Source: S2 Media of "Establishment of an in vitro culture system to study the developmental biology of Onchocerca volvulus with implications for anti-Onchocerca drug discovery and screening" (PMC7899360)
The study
The authors take infective L3 larvae from dissected Simulium damnosum flies, keep them in different media and sera with or without mammalian feeder cells, and follow motility, moulting, size and behaviour under an inverted microscope.

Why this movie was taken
It documents the behaviour of adult worms in one co-culture condition at day 228 of culture: DMEM with 10% FBS on a layer of LLC-MK2 monkey kidney feeder cells. The caption says the worms are two males and one female; no label in the frames says which is which. Single panel, light microscopy, no fluorescent marker described, so the pink-red colour is not a reporter. No drug treatment is described. Frame interval, playback speed, magnification and scale are not given; there is no clock or scale bar, and many frames are repeats (about 377 distinct of 1505).

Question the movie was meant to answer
How do adult male and female worms kept together in this culture move and position themselves relative to one another?

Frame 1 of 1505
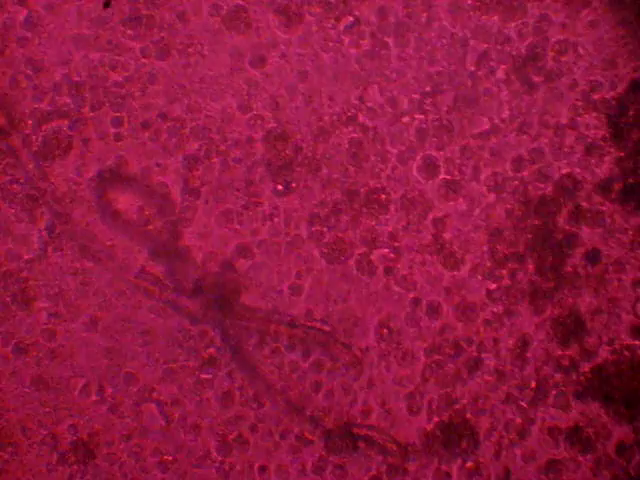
Adult *Onchocerca volvulus*, raised from fly-derived L3 larvae, are lying together over LLC-MK2 kidney cells at day 228, with their slender bodies crossing at a dense knot. A nematode moves by contracting longitudinal muscles against a pressurised body cavity inside a tough, flexible cuticle; with no circular muscle, it can bend, coil and thrash but not crawl by peristalsis. In the human host, females stay coiled in subcutaneous nodules while the smaller males migrate between nodules to inseminate them. Here no nodule holds the worms, so the movie asks whether the two sexes still move and stay close. The feeder cells probably supply secreted factors and help condition the medium.

From the knot, one stretch of worm doubles back in a closed loop while others extend the opposite way over the monolayer. The loop is blurred and some outer stretches are sharper, so the bodies probably lie at different heights above the cells. Many feeder cells look rounded, with dark granular clumps among them, which suggests an old, crowded or partly deteriorating layer. One still frame cannot establish motility, nor whether the knot is mating, mutual attraction or simple tangling, and I cannot assign individuals or sexes.

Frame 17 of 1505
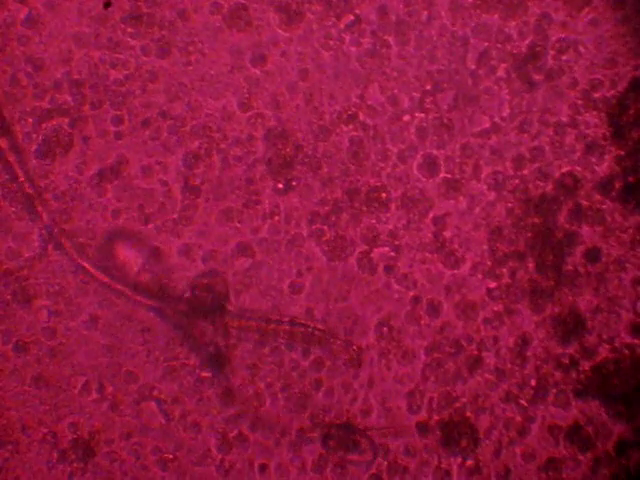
The worms are alive and bending actively: the feeder cells keep their positions while the bodies move across them, so this is muscle-driven movement and not drift of the dish. The doubled-back loop shortens progressively and draws in toward the knot. The long stretch on the loop's side of the knot sharpens into a smooth, taut curve; because the feeder cells stay similarly focused, that stretch has probably settled toward their plane.

On the opposite side, the body that reached toward a dark cell clump fades and now appears as a short, dark stump below the knot. It has probably lifted and folded, though it may have partly withdrawn. A thin curved end beside the clump also changes its bend. Local contraction of longitudinal muscle, on one side of the body at a time, would explain such bending without any change in body length.

One stretch leaving the knot hardly moves, so activity is uneven along or between worms. The knot holds throughout, but that fits entanglement as well as mating.

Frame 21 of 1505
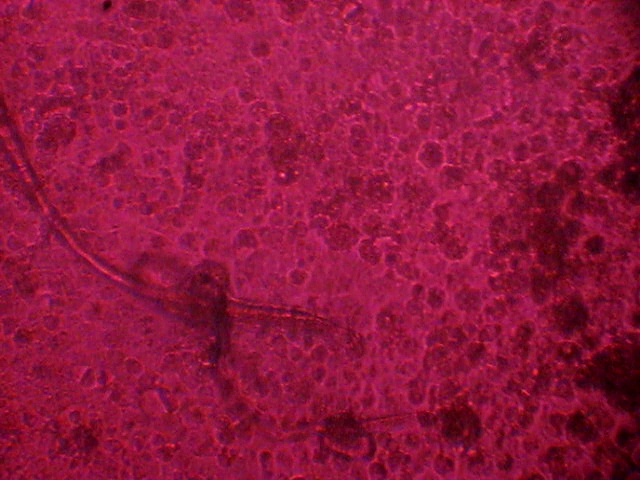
The worms keep drawing their slack toward the knot. The doubled-back loop has shrunk to a low, faint arch beside it, continuing the same inward movement. The whole field shifts slightly, so only changes relative to the feeder cells count as worm movement. By that test the loop and the body below the knot are active, while the stretch on the far side of the knot stays nearly still.

Below the knot, the broad, wedge-shaped shadow narrows into one dark strand, and a faint curved continuation now runs from it toward the cell clump. This argues against my earlier suggestion that this body had partly withdrawn; more probably it had bent out of focus, and the thin end at the clump may belong to it.

Body may be sliding through the knot, taking up the loop's slack, but local bending or lifting of the loop could look the same. The crossing persists without showing whether it is mating or tangling.

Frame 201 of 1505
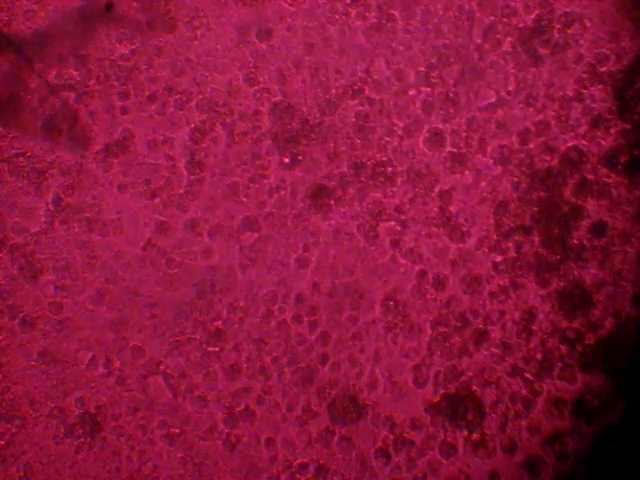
The worms carry their knot almost entirely out of view, still joined for as long as it can be seen. The feeder cells keep their places throughout, so this is the worms' own travel and not a stage move. For most of the interval the knot stays put, with one body hooked over another and its long limb bending down past the cell clumps. A fold re-forms on the former loop's side, so the slack was not simply being reeled in, as I had suggested. That folded limb then swings rapidly below the knot and up on the far side, blurred because it has probably lifted off the cells, while the stretch beyond the knot stays nearly in place.

Only then does the whole group leave. The crossing tightens into a compact, dark mass and slides toward the side where the long stretch entered, trailing its hairpin fold and two limbs. Slow local bending followed by quick group travel fits a shift to more coordinated muscle contraction. A knot that survives the trip fits coupling or entanglement, so mating remains unproven. A dark clump lies newly on the layer where the swinging limb's outer part passed, so that limb probably dislodged or dropped it.

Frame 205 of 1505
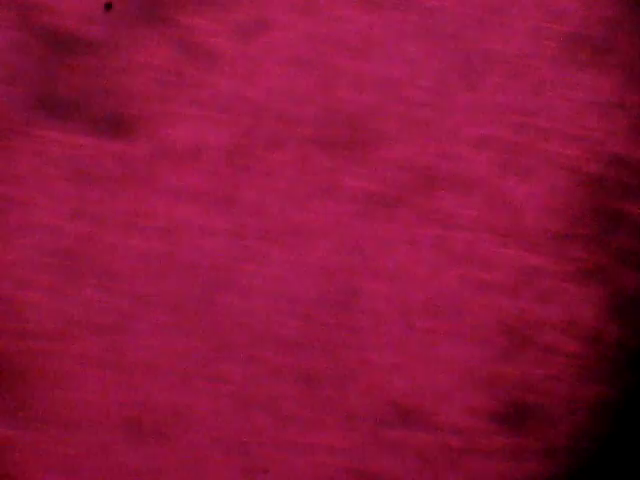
No new worm behaviour can be read here, because the dish itself is now moving. The feeder cells, which had kept their places while the worms withdrew, all smear together along one direction, and no worm could drag a whole layer that way. The blurred worm bodies at the edge of the view shift inward at the same time, so their apparent return is probably carriage with the dish, likely as the operator follows them, although some active bending could be hidden in the blur.

The worms' earlier exit still stands as their own movement, since the cells were stationary then. It probably took them only a short way, as part of the group remains at the edge. Whether they are still entangled, coupled or separated must wait until the cells come to rest and the bodies can be traced.

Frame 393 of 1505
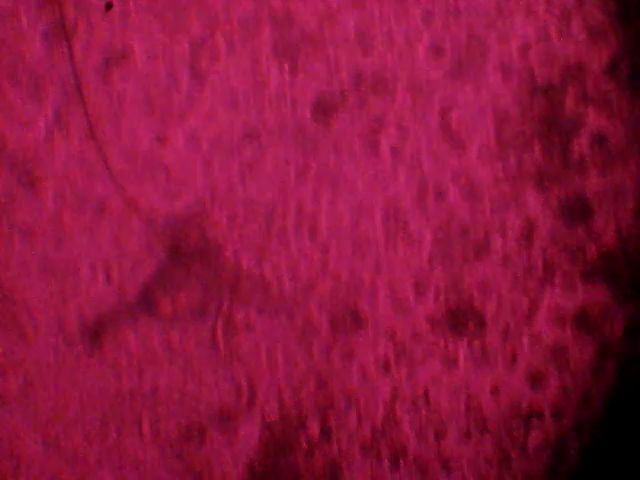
The worms are still gathered at one knot and still active there, so their earlier withdrawal did not separate them. Once the feeder cells came to rest, a smooth, tapering stretch led into a dense cluster of folded bodies. With the cells stationary, the cluster then moved farther along the layer as this stretch straightened, and the free limbs swung from one arrangement to another. Later apparent travel is mostly dish movement, but in a second still period a side limb folded down and away while the knot tightened into a triangular loop.

The fairly constant straight stretch probably keeps balanced muscle tone, while bending concentrates in the cluster. Its paired lines may be the edges of one translucent body or two bodies side by side. In many nematodes, males coil their tail around the female to mate; persistent clustering fits that, but entanglement fits equally well. The cells are smearing again, so the latest position shift and thinner outline say little about behaviour.

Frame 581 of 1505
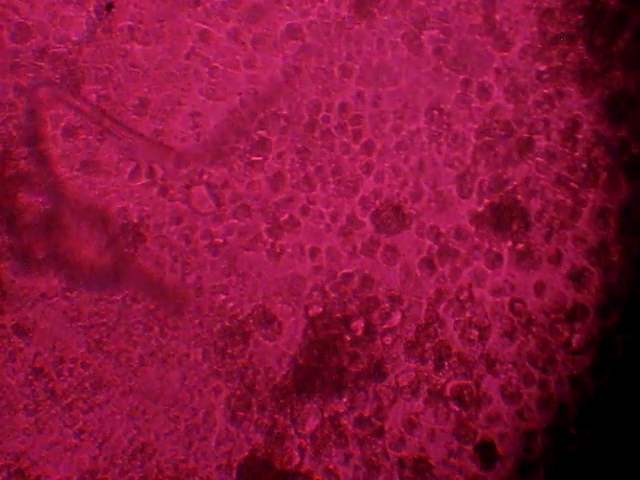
The worms repeatedly open and refold their shared cluster, then carry most of it away from the dark cell clump. The feeder cells stay fixed once the initial blur clears, so this is muscle-driven movement. A slender limb first curls into a tight loop beside the cluster, then that shape is lost as limbs spread widely, one reaching past the dark cell clump and another extending sideways over the layer. The limbs later fold back and the dense part moves away quickly. The connecting stretch swings with it and leaves view, while one side limb is left reaching back over the layer with a sharp bend along it.

That bend belongs to a side limb, so it does not weaken my view that the connecting stretch bends less than the cluster. The stretch does pivot as the knot pulls on it. Changes in focus suggest that parts also lift off the cells. Paired strands along the stretch separate slightly at one point, making two bodies, or one folded back, more likely there than two edges of one.

Bodies extend and regroup without clearly dispersing. This fits mutual contact or entanglement; the looped limb alone cannot identify a male or show mating.

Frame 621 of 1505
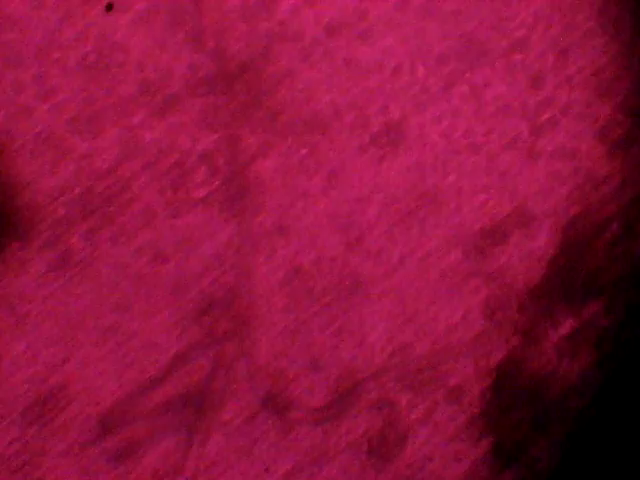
The worms are still moving as a joined group, and most of the action is one long limb swinging from side to side. With the feeder cells nearly at rest, its outer part first swings down toward the dark clump. It later reaches back up and away, then sweeps down again into a shallow S. Such opposed bends fit alternating contraction of dorsal and ventral longitudinal muscle in a limb whose outer part is probably free.

During the second sweep the cells stay fixed while the dense cluster moves along the layer and opens into several limbs, so this shift belongs to the worms. The connecting stretch is back in view and runs down to the same cluster. Intervening shifts of the whole layer, and the diagonal smear now, are dish movement. The splayed limbs still meet at the crossing, so loosening has not become separation. Staying together through such vigorous movement fits entanglement or sustained contact, but no sex or copulation can be identified.

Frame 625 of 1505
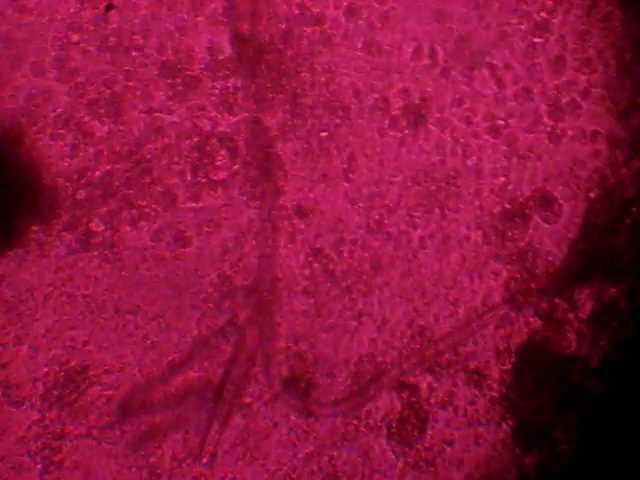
The worms hardly change posture over this brief interval. The limbs, crossing and dark clumps shift by much the same amount as the feeder cells, so the displacement is dish movement. As the layer sharpens, the fan of limbs still converges on the crossing and the outer limb keeps its shallow S, which suggests a momentary hold between sweeps, though the interval is too short to call it rest.

The outer limb can now be followed past its bend into a long, nearly straight stretch reaching the dark mass at the layer's edge, so its reach was underestimated in the blur. A slender limb below the crossing shows two parallel lines narrowing to one apparent tip. That fits the two edges of a single translucent body and weakens my preference for reading paired strands as two bodies. The link between the outer limb and the crossing is hidden beside a clump, so individuals, sexes and coupling stay unresolved.

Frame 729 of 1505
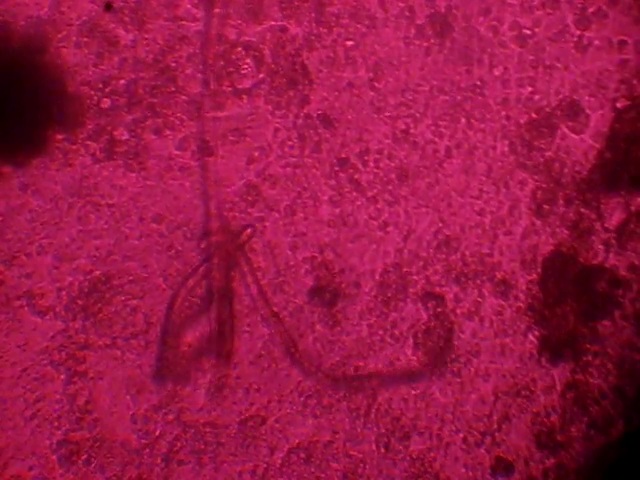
The worms remain joined at the crossing while one limb folds in, doubles back and swings out again. With the feeder cells still, the reach to the layer's edge collapses into an angular loop around the small dark clump, then a tight hook. The outer part next lies back across the bundle before opening outward into a broad curve ending beside the larger clump. This fits bending by longitudinal muscle, with the active bend shifting along a body of constant length. Both clumps keep their places among the cells, so the limb passes them without dislodging them.

The limb can now be traced directly to the crossing, settling the link that was hidden earlier. The connecting stretch also shifts sideways and sharpens before the later dish movement, so it has probably settled toward the cells' plane. A short looped or blunt projection now shows at the crossing; it could be a fold or a body end, and does not establish copulation. Such free limb movement with a persistent junction fits either entanglement or sustained contact.

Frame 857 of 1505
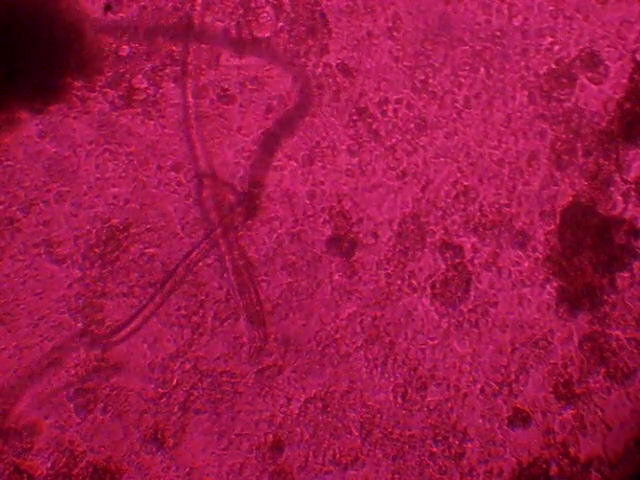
The worms stay joined at the crossing while two limbs unfold in opposite directions, so bending is active on both sides of the junction. The limb that had reached toward the larger clump first doubles back on itself, then swings over the connecting stretch and holds a broad arch toward the opaque mass opposite. It is blurred while the feeder cells stay sharp, so it has probably lifted off them. The limb on the other side opens from a tight hook and extends until it leaves view; its extra length was probably folded or tilted upward before, although sliding through the knot is possible. The central limb barely moves, which suggests local control of muscle tone.

Finally the crossing loosens, and a curved band links the connecting stretch to the base of the arched limb. The small projection I noted there is therefore more likely a fold than a body end. A body wrapped around its neighbours favours entanglement slightly, but male coiling in copulation is not excluded.

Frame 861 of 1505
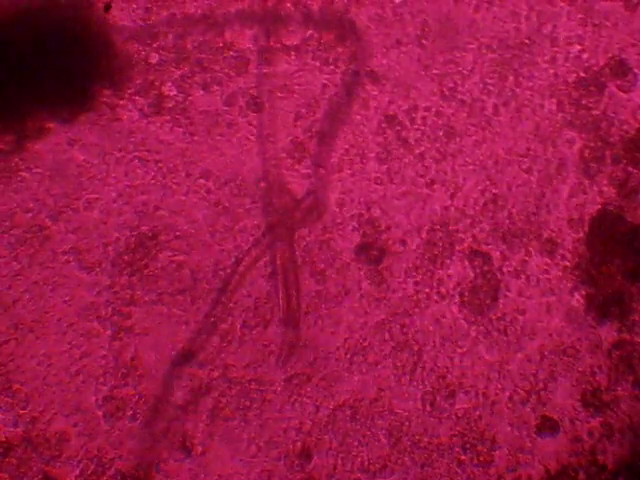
The worms shift as one linked group across the feeder layer, toward the larger clump. Dish movement smears the cells at first, but the crossing ends up displaced about twice as far as the cells, so roughly half of its shift belongs to the worms. The tip of the central limb nearly keeps its place among the cells while its base moves with the crossing, so that limb swings to a steeper angle, perhaps because its tip touches the layer or because the knot pulls only its base. The limb beside it swings inward and narrows the angle between them, and the arched limb sharpens into an angular bend.

The connecting stretch blurs more than the cells, so it has probably lifted off them. The gap I saw at the crossing has closed into a compact junction, so that loosening was brief and not the start of separation. This persistent linkage still fits either entanglement or copulation.

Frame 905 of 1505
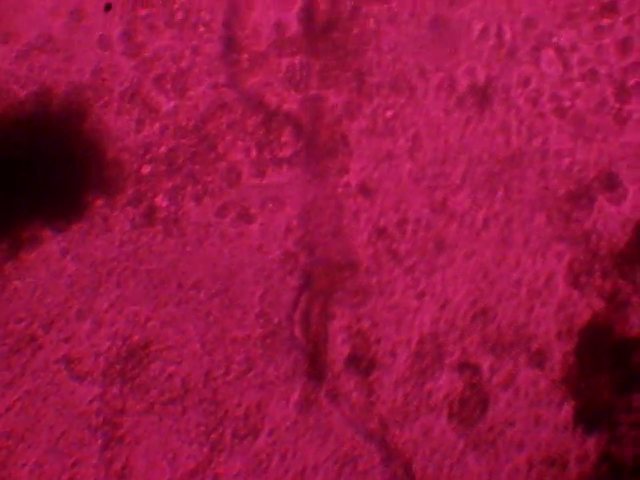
The worms pull their crossing rapidly along the feeder layer while keeping it intact, let it slip partway back, then swing one long limb across to the other side. The first shift is worm-driven: the cells are almost still as the crossing moves toward the side where the connecting stretch enters, and the central limb tilts and is drawn after it. The crossing therefore turns off its direct line toward the larger clump. It later settles partway back, nearer the small clump.

The arched limb folds against the connecting stretch into a narrow loop, while its outer part later turns away from the opaque mass. The limb beside the central one then sweeps more slowly beneath or behind it, ending on the larger clump's side. Its bend reverses, consistent with contraction switching to the opposing longitudinal muscles. The central limb shows little bending until late, when it curves slightly.

The late displacement and softening of the cells are dish and focus changes, so the loop's fading is not evidence that it opened. A junction surviving both a pull and a limb crossing fits entanglement or copulation; more crossing could also tighten a tangle.

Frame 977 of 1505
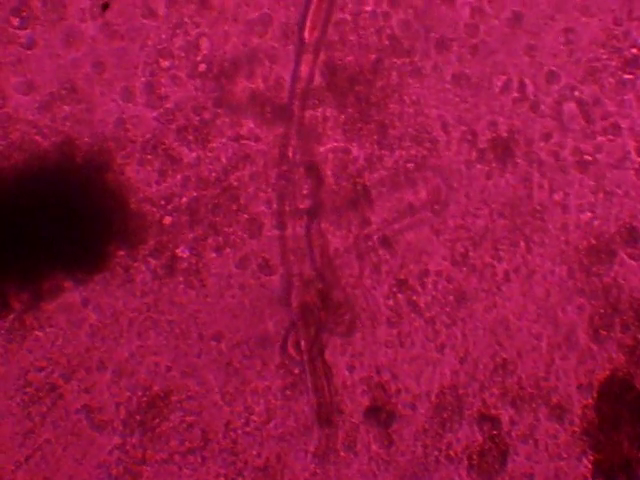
The worms stay joined while one limb swings away from the larger clump and doubles back into a hairpin. The first sweep is fast, carrying it up past the small clump. Its folded outer part then pivots more slowly about the crossing, toward the connecting stretch's side. The feeder cells hold nearly still through most of this, so local muscle contraction is doing the work. The hairpin stays pale beside sharper cells, so it has probably lifted off the layer. The arched limb also bends more tightly, while the central limb stays almost straight.

At the end the cells and crossing shift together, which is dish movement. The connecting stretch sharpens most, and its two dark margins enclose a bright interior, fitting one translucent body. A separate strand now lies beside it, possibly the arched limb's base, so paired lines mean different things in different places. The small loop at the crossing is still visible, confirming that its fading was optical. Entanglement and copulation both remain possible.

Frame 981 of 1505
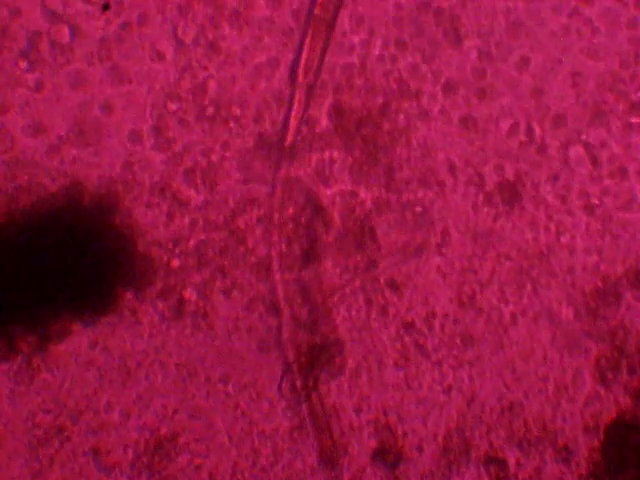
The worms change posture only slightly, because most of this shift is dish movement. The feeder cells, the opaque mass, the crossing and the tip of the central limb all move in the same direction by nearly the same amount, so the central limb is essentially holding its pose. What remains belongs to the connecting stretch, which bows modestly toward the opaque mass relative to the cells. That fits slightly greater muscle shortening along one side of the body, although a pull from the crossing could bend it passively.

The part of this stretch farthest from the crossing is crisp, while the neighbouring strand spreads into a broad, soft shadow. The two therefore probably lie at different heights, which supports two separate lengths of body there rather than two edges of one. The hairpin also fades until mainly one arm is traceable, but the cells change focus too, so I cannot say that it opened. The junction persists, and copulation remains unproven.

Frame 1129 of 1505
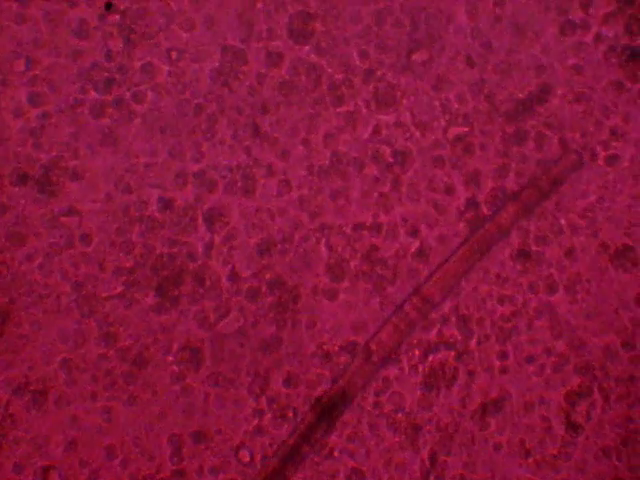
The worms first draw their folded limbs in around the still-joined crossing, then the stretch leading away from it swings widely. Early on, the feeder cells barely move while the shadowy strand beside the connecting stretch disappears and a pale loop forms beside the central limb, so slack is probably being refolded by local muscle contraction. The small loop at the crossing becomes a dark, hanging hook. This reopens the possibility that it is a body end, which I had thought less likely than a fold.

The dish then moves, carrying the view along the connecting stretch and leaving the knot out of sight. Judged against recognisable cells, the outer part first swings modestly, then reverses in a larger, faster sweep, while the part nearer the knot shifts less. The body stays nearly straight, so bending probably lies outside the visible stretch. It now seems to stop bluntly: either a true end or a length rising out of focus. Neither sex nor continued coupling can be judged here.

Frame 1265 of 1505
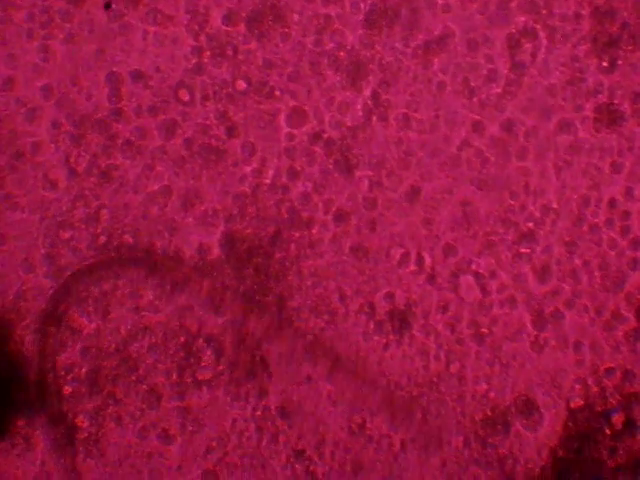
The worm flexes, extends and flexes again through this free limb, so the stretch that stayed nearly straight in my last note is itself an active bending region. With the feeder cells almost still, it first folds from a straight diagonal into an arch and drops mostly out of view. Once the dish has moved, the limb is back in view. Judged against the cells, its middle then straightens while its tip barely shifts. The outer part next swings down past the dark clump, deepening the bend into a broad hook. Repeated bending to the same side fits dominant contraction of the longitudinal muscle along the inner curve, with pressurised body fluid and cuticle helping the body straighten when it relaxes.

The blunt tip recurs in different postures, once in good focus, so it is probably a true body end. During the last bend the outer part fades while the cells stay sharp, suggesting it lifts off the layer. Neither the knot nor a partner can be identified here, so coupling and sex remain unresolved.

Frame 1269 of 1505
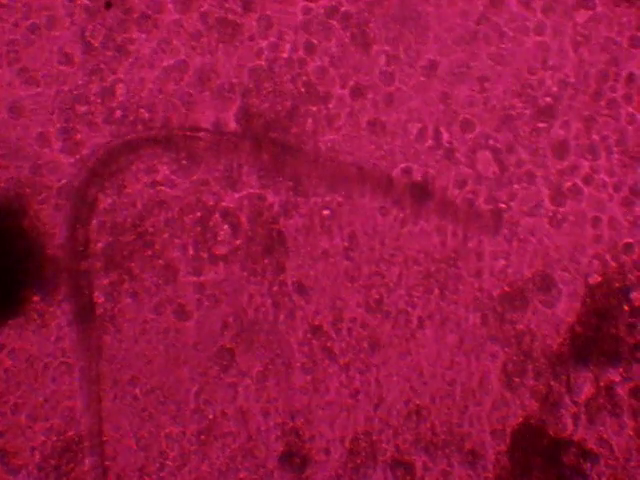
The worm reopens its hook, swinging the outer part of the free limb back the way it came. Most of the shift in view is dish movement, since the feeder cells smear and then settle in new places. Relative to them, the body beside the opaque mass and the top of the bend barely move, while the outer limb rises until it lies across a small dark cell clump. That dark patch near the end is therefore feeder cells, not an organ inside the worm.

Relaxation of muscle along the inner curve, or contraction of the opposing longitudinal muscles, would explain the partial straightening. The swing happened during the dish movement, so stirred medium may also have pushed the raised limb. The outer limb is now sharper, so it has probably settled nearer the cells, and its blunt tip reappears, supporting a true body end. No partner or knot can be identified here.

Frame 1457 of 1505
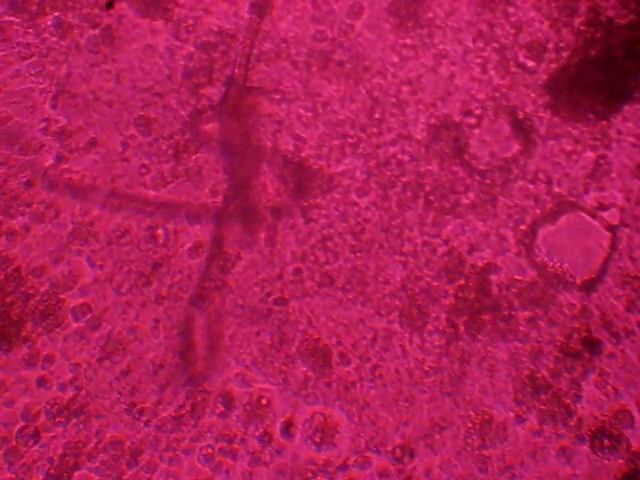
The worms are still joined: following the hooked limb back along its body returns us to the crossing, which outlasted its time out of view. Before that, with the feeder cells almost still, the hook opens and the outer limb swings up past its earlier position, consistent with contraction switching to the opposing longitudinal muscles. The body then runs nearly straight out of view as the dish is moved along it, so this active limb and the crossing probably belong to one long worm, although no single view spans both.

At the crossing, one side limb kinks sharply near its base, and the kink closes into a small loop against the bundle. The outer part of the side limb then lies across the bundle farther down as a gentle curve, and its narrow end becomes visible. Local tightening of longitudinal muscle along the kink's inner side would explain this. Judged against two clear, rimmed gaps in the feeder layer, the crossing also shifts quickly away from them, then nearly stops. The limb below draws up into a narrow loop, either a fold or one translucent body's margins. Persistent linkage again fits entanglement or copulation; sex remains unidentifiable.

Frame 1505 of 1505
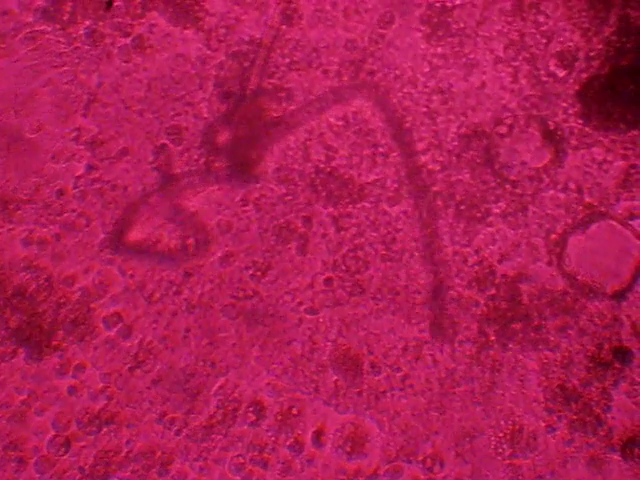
The worms end the movie still joined, with one limb unfolding from across the bundle into a wide arch on the opposite side. The gently curved side limb proves to be the outer part of this limb, which leaves the crossing, doubles back and passes over or under the bundle. Its hairpin opens quickly, then the outer part swings more slowly below the crossing toward the rimmed gaps, fitting relaxation along the inner curve or contraction of opposing longitudinal muscles.

The narrow loop below widens into a triangle and swings away, so it was a fold, not one body's margins. Allowing for a small dish shift, the dark bundle also draws up toward the connecting stretch, and its lower stub shortens, probably by folding or tilting.

Across the movie, the worms remain vigorously motile at day 228 and gather repeatedly at one crossing without visible separation. Freeing a crossed limb leaves that junction intact, but mating and tangling remain indistinguishable, and neither sex can be assigned.

